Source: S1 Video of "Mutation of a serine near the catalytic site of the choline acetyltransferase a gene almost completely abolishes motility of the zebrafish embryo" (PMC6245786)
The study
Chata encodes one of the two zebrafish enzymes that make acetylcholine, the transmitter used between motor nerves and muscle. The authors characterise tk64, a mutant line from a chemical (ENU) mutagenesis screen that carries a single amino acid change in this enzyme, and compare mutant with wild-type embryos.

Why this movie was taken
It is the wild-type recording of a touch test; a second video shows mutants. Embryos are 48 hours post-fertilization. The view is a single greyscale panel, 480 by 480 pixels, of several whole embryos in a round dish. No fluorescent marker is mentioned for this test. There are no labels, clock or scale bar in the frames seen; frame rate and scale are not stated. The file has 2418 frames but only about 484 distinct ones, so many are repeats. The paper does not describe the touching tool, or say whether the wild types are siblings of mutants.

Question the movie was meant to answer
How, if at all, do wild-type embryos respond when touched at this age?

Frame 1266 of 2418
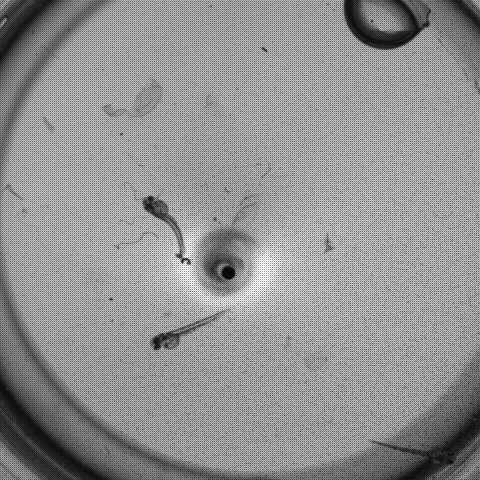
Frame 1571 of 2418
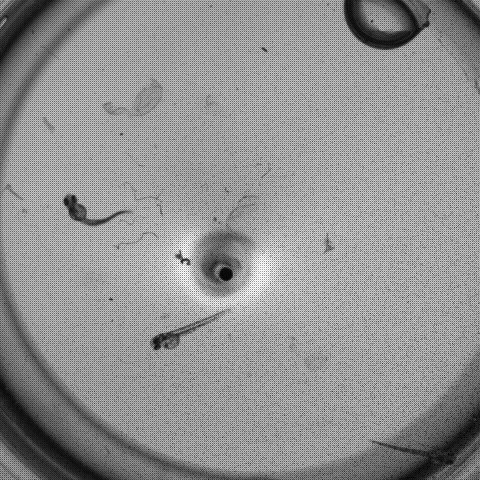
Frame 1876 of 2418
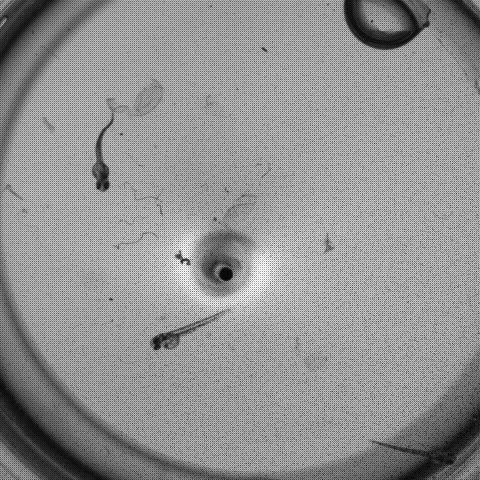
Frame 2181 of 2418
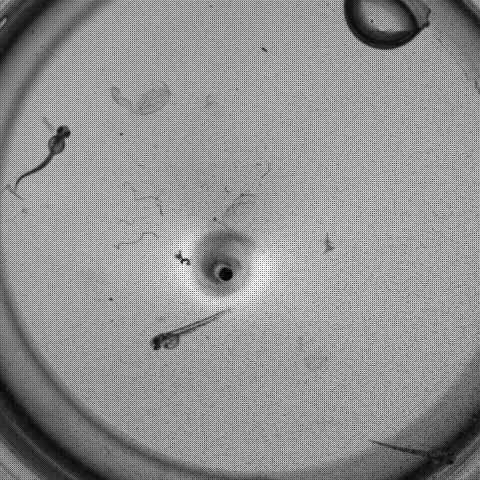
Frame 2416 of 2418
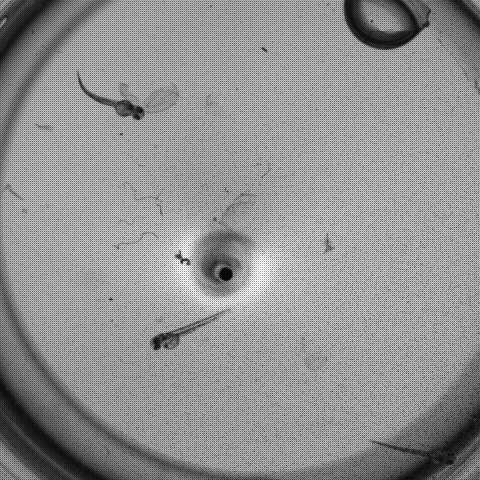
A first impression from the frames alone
Escape becomes sustained one-sided circling: nearly two full right turns, after a leftward start. Seen: the first escape bend and the sharp fold near frame 1381 both turn the head left, away from the tool. At frame 1450 the embryo faces away from the shed membrane, and it has the same heading again at frame 1876 after a complete rightward circle. By about frame 2347 it has turned most of a second circle. Total rightward turning is therefore larger than the summary says (it counts only from 1571), and both loops cover almost the same patch of dish. The later bias is toward the side first touched. Inference: descending drive may be uneven, vestibular or steering control may be immature, or the sign may have been set by the touch. The wall lies on the embryo's left for part of each loop, so wall effects are a confound.

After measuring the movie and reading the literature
One touched fish embryo rights itself, circles rightward
After one touch, one two-day-old zebrafish embryo swam briefly while tipped on its side, rolled upright, and then circled to its right for almost two turns, with its tail bending further right than left in 23 of 23 cleanly tracked beats.

What could not be tested comes first. This is one wild-type embryo, one touch and one swim. The paper's other movie shows a mutant that does not swim, and the second wild-type embryo is not touched. Cause, repeatability and any link to the touched side are untested.

The observation itself is real. I tracked head direction and tail shape in every decoded frame from 1461 to 2416. The embryo turns right by about 620 degrees net, and by 660 degrees up to frame 2346. It regains its starting direction near 1876, as the first reader said. The two loops have similar radii, with centres a quarter of a body length apart.

The turning is built into the swim stroke. With tracking errors removed, the tail bends further right than left in 23 of 23 beats (about 131 against 65 degrees), and the head turns right in 22 of 23, by about 22 degrees per beat. More asymmetric beats turn more, but both fade through the bout; with time held constant the link is weak (-0.35 to -0.41).

The 'leftward start' needs correcting. The embryo is tipped over before the touch, with the yolk to one side in the image. The first bend goes image-left, away from the tool, in line with the known contralateral first turn. The fold near 1381 happens while it is tipped, and at 1441-1451 its tail bends out of the image plane, so this is not a clean left turn. The embryo is upright from about 1481-1511, and right circling begins as it rights itself. The switch from left to right is partly a change of posture.

Wall steering is not favoured: turning is larger more than a body length from the wall (31 against 19 degrees). But distance changes with time, so it is not fully excluded. A slight tilt persists in almost every beat, yet turning does not follow it (-0.07, 21 beats). I favour unequal left-right drive in this bout (inference, about 60%); its origin is open, and a slight body asymmetry would look the same.

The source paper reports only that wild types escape, and its one touch-based plot counts motility mutants (Fig 3B). One-way circling and individual handedness are known in 6 dpf larvae after lights-off, with bias established by 4 dpf. What is left as new is the age and the setting, in one animal. It is worth repeat touches to both sides of several embryos, but is not a finding yet.

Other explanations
1. Wall steering, about 10%. For: wall on the left for part of each loop. Against: turning is larger beyond one body length from the wall (-31 deg, 6 beats, against -19, 17 beats, cleaned). Caution: distance and time are correlated (-0.54), the fish being nearer the wall later, and the partial correlation with time held constant is only -0.33; before frame 1900 the 7 near beats average -27. So the data do not favour the wall, but do not fully exclude it. 2. Residual tilt or vestibular imbalance, about 15-20% as contributor. For: circling begins at righting; a small leftward offset of the dark axis persists in all beats after the first (25/26), larger at 2206-2271. Against: it is near zero (-0.1 to -0.9 px) at 1611-1826 with strong turning; turn and offset do not correlate (-0.07, p=0.77, 21 beats), and three of the more tilted beats turn -9, -4 and -27 deg. The proxy passes its control (+1.2 to +4 px in the visibly tipped first frames) but is crude. 3. Fixed body asymmetry, about 10%: straight by eye before touch, not excluded. 4. Sign set by the touch: untestable with one touch, and the touched side itself is uncertain in a tipped embryo. 5. Artefact, under 3%: no splices or repeated decoded frames; jumps every 250 frames look like codec key frames (inference). Mirroring would swap sides only.

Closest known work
Nearest opened: PMC7054361 (passages): 6 dpf larvae circle one way after lights-off and keep their side across trials (69.6%). Same: sustained one-way circling in wild type. Differs: age, dark-induced, repeated routine turns rather than asymmetric beats of one touch-evoked bout. PMC8685292 (passages): turn bias tested from 3 dpf, established by 4 dpf, its neurons present at 2 dpf; no touch, no 2 dpf behaviour. PMC4904276 (passages): touch gives a contralateral first turn (8/8 larvae); later swimming direction not studied. PMC10006170 (passages): 6 dpf larvae correct roll with an ear-up body bend, without swimming. PMC2717804 (abstract passages only): vision-driven looping. PMC7545590 (passages): touch-evoked swims at 54-56 hpf, distance and speed. PMC12180146 (passages): escape kinematics at 6-7 dpf. PMC4841782 not opened (abstract in search): runs of same-side turns. What is left as new: only the age and setting, in one embryo.

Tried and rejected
Against my reading: the turn-asymmetry link weakens to -0.35 to -0.41 with time held constant; the wall result is partly confounded with time; a small tilt offset persists in nearly all beats; one beat of 26 does not turn right. Failed: automatic skeletons for 1206-1366 mostly caught the tool, so no asymmetry is claimed before 1461; by eye the tail already hooks to image-right at 1246, 1276 and 1316 while the tipped embryo makes no full turn, not measured. Eye size and eye-line skew as roll measures were unstable. Frame differences in the mutant movie peak while the tool moves, so no twitch is claimed. All ten searches used; none found turning asymmetry measured in 2 dpf touch-evoked swims. Classic ontogeny papers (such as Mueller and van Leeuwen 2004, cited) were not read, and the effect may be described there.

